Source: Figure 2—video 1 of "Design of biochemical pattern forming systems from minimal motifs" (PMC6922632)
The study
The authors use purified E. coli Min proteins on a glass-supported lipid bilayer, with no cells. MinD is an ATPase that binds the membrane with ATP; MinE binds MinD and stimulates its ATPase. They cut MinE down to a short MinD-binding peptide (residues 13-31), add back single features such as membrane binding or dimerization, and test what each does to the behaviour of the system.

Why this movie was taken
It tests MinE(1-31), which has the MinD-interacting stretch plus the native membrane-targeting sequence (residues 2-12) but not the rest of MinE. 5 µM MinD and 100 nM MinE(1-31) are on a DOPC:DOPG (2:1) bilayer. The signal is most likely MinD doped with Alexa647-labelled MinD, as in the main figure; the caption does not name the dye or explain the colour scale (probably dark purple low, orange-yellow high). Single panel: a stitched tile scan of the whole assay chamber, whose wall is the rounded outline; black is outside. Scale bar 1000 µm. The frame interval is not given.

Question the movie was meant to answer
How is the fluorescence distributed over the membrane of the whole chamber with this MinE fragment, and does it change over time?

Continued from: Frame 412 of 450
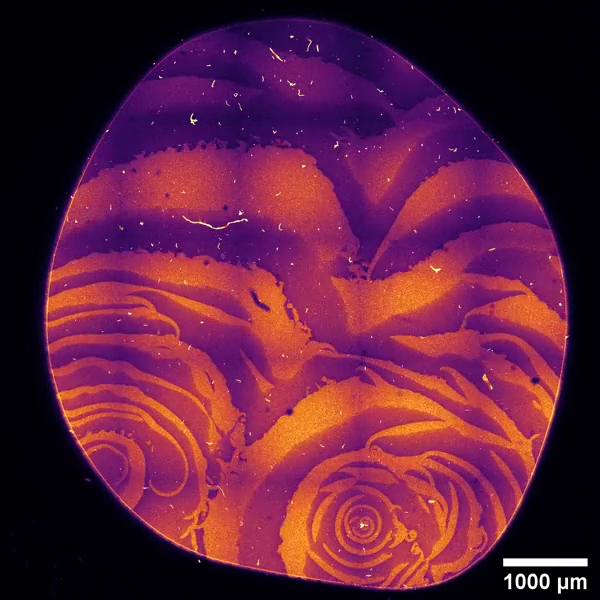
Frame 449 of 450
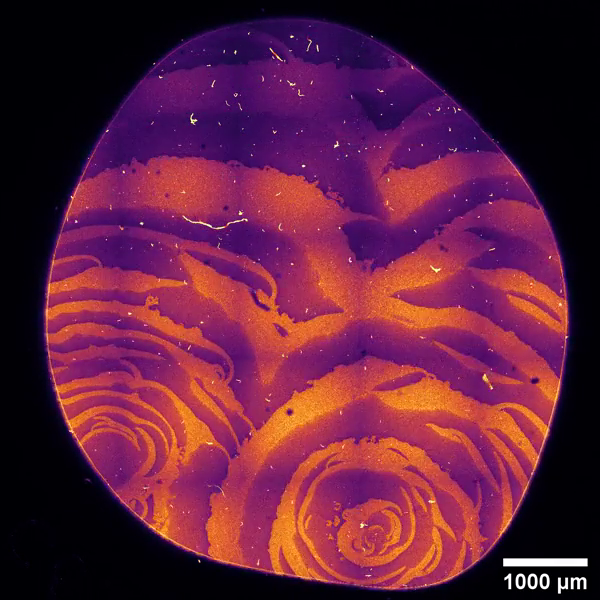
MinD's cycle still has not settled to a steady state, as both lower pacemakers rebuild while their waves repeat up the chamber. The last target ring at the bright speck expanded about 0.8-1.1 mm, and its centre cleared. MinD then reloaded from a coil beside the speck, so the local trigger and single dominance I proposed are less secure. The lower-left core likewise passed from a focus through clustered rings to nested crescents, although its seam with the lower source still shifted toward it.

In midchamber, the left band crossed the depleted pocket and joined the right-hand bands, putting a new V-shaped junction almost where the previous one stood. Above it, a small curl stretched into a thin bridge, probably recruitment at the edge of recovering membrane.

The dim upper front and the brighter one below each advanced about 1 mm, supporting similar speeds despite different MinD signal. MinE(1-31) thus sustains chamber-wide waves without MinE's dimerisation domain, though irregularly.

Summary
MinD-ATP binds the bilayer cooperatively. MinE(1-31) binds MinD and presumably triggers hydrolysis, releasing MinD to swap nucleotide and rebind. Times are frame numbers because the interval is unknown.

At frame 1 MinD covered most of the membrane, apart from two MinD-poor territories. Near frame 25 a third, larger zone released MinD almost at once; the zones fused and covered about 70% of the chamber by frame 46. By frame 58 MinD was rebinding at scattered foci that became rings. Through frame 113 foci fused into sheets that released MinD from within, and narrow travelling bands appeared. By frame 169 free band ends had curled into spirals, so released membrane soon became excitable again.

From frame 226 waves came mainly from lower-left and right-wall centres. Fronts fused across the chamber by frame 283. A third source, in the lower chamber, grew from frame 283 and dominated the lower chamber by frame 412, when the right wall had lost its distinct core. At frame 449 the lower and lower-left sources were still reorganising, with no steady state reached.

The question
MinD is distributed unevenly, and the distribution changes throughout. Near-uniform coverage with two depleted territories (frame 1) gives way to foci and rings (frame 58), spirals beside ring-pitted sheets (frame 169), then broad fronts from a few centres (frames 269, 325 and 449). The patterns are irregular and coexist. Signal is lower near the top, but loaded and released membrane are dimmed alike (about 1.8-fold apart there, 1.55-fold at the bottom), so this is probably illumination or focus, not weaker cycling.

The movie answers this clearly for MinD. It shows that MinE(1-31) supports chamber-wide waves without MinE's dimerisation domain, although a recent model paper describes dimerisation as required for patterning in cells and in vitro [PMC10691731]. It cannot show that the membrane-targeting sequence is required, which needs the 13-31 peptide under matched conditions; full-length MinE lacking that sequence still makes waves [PMC5473585]. MinE's own distribution is unseen. Periods and speeds can be given only per frame.

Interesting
1. *A few sources take over from scattered nucleation, yet fewer than half of their waves survive (frames 226-449).* MinD returned about every 16-18 frames around the sources but only every 31-36 in the upper chamber, because narrow bands taper out between broad ones. Fronts moved about 14 µm per frame near the sources and about 20 higher up, as expected if closely spaced waves enter partly recovered membrane, although curvature also slows small rings. The takeover and wave loss are clear. Faster pacing does not explain which source won: over frames 355-412 the lower and lower-left cores were matched, and the quicker coil beside the speck shrank. Pinning is doubtful too. Test: repeat in fresh chambers, and place artificial defects.

2. *Foci light up ahead of fronts and fuse into them, giving ragged leading edges but smoother rears (frames 254-340).* Binding may need rare local seeds on primed membrane, whereas release spreads more evenly. I am confident of the pattern, less so of the mechanism. Test: single-molecule imaging at front edges, and MinD mutants with weakened dimerisation or membrane binding.

3. *Local loading seems to start the release clock (frames 46-79, 340-355).* The lower sheet first released where it had first loaded, about 24 frames earlier, and loading and release times correlated across it (r about 0.6). After release MinD falls fast, then drains slowly with no clear average plateau, and the next front usually arrives near the minimum. MinE(1-31) building up on loaded membrane and lingering after release would explain both. In the companion movie with MinE(2-31)-msfGFP, one signal jumps at the front and the other, probably MinE, builds to a peak at the rear. The timing is measured; the cause is a guess. Test: image labelled MinE(1-31) with MinD, and vary its concentration.

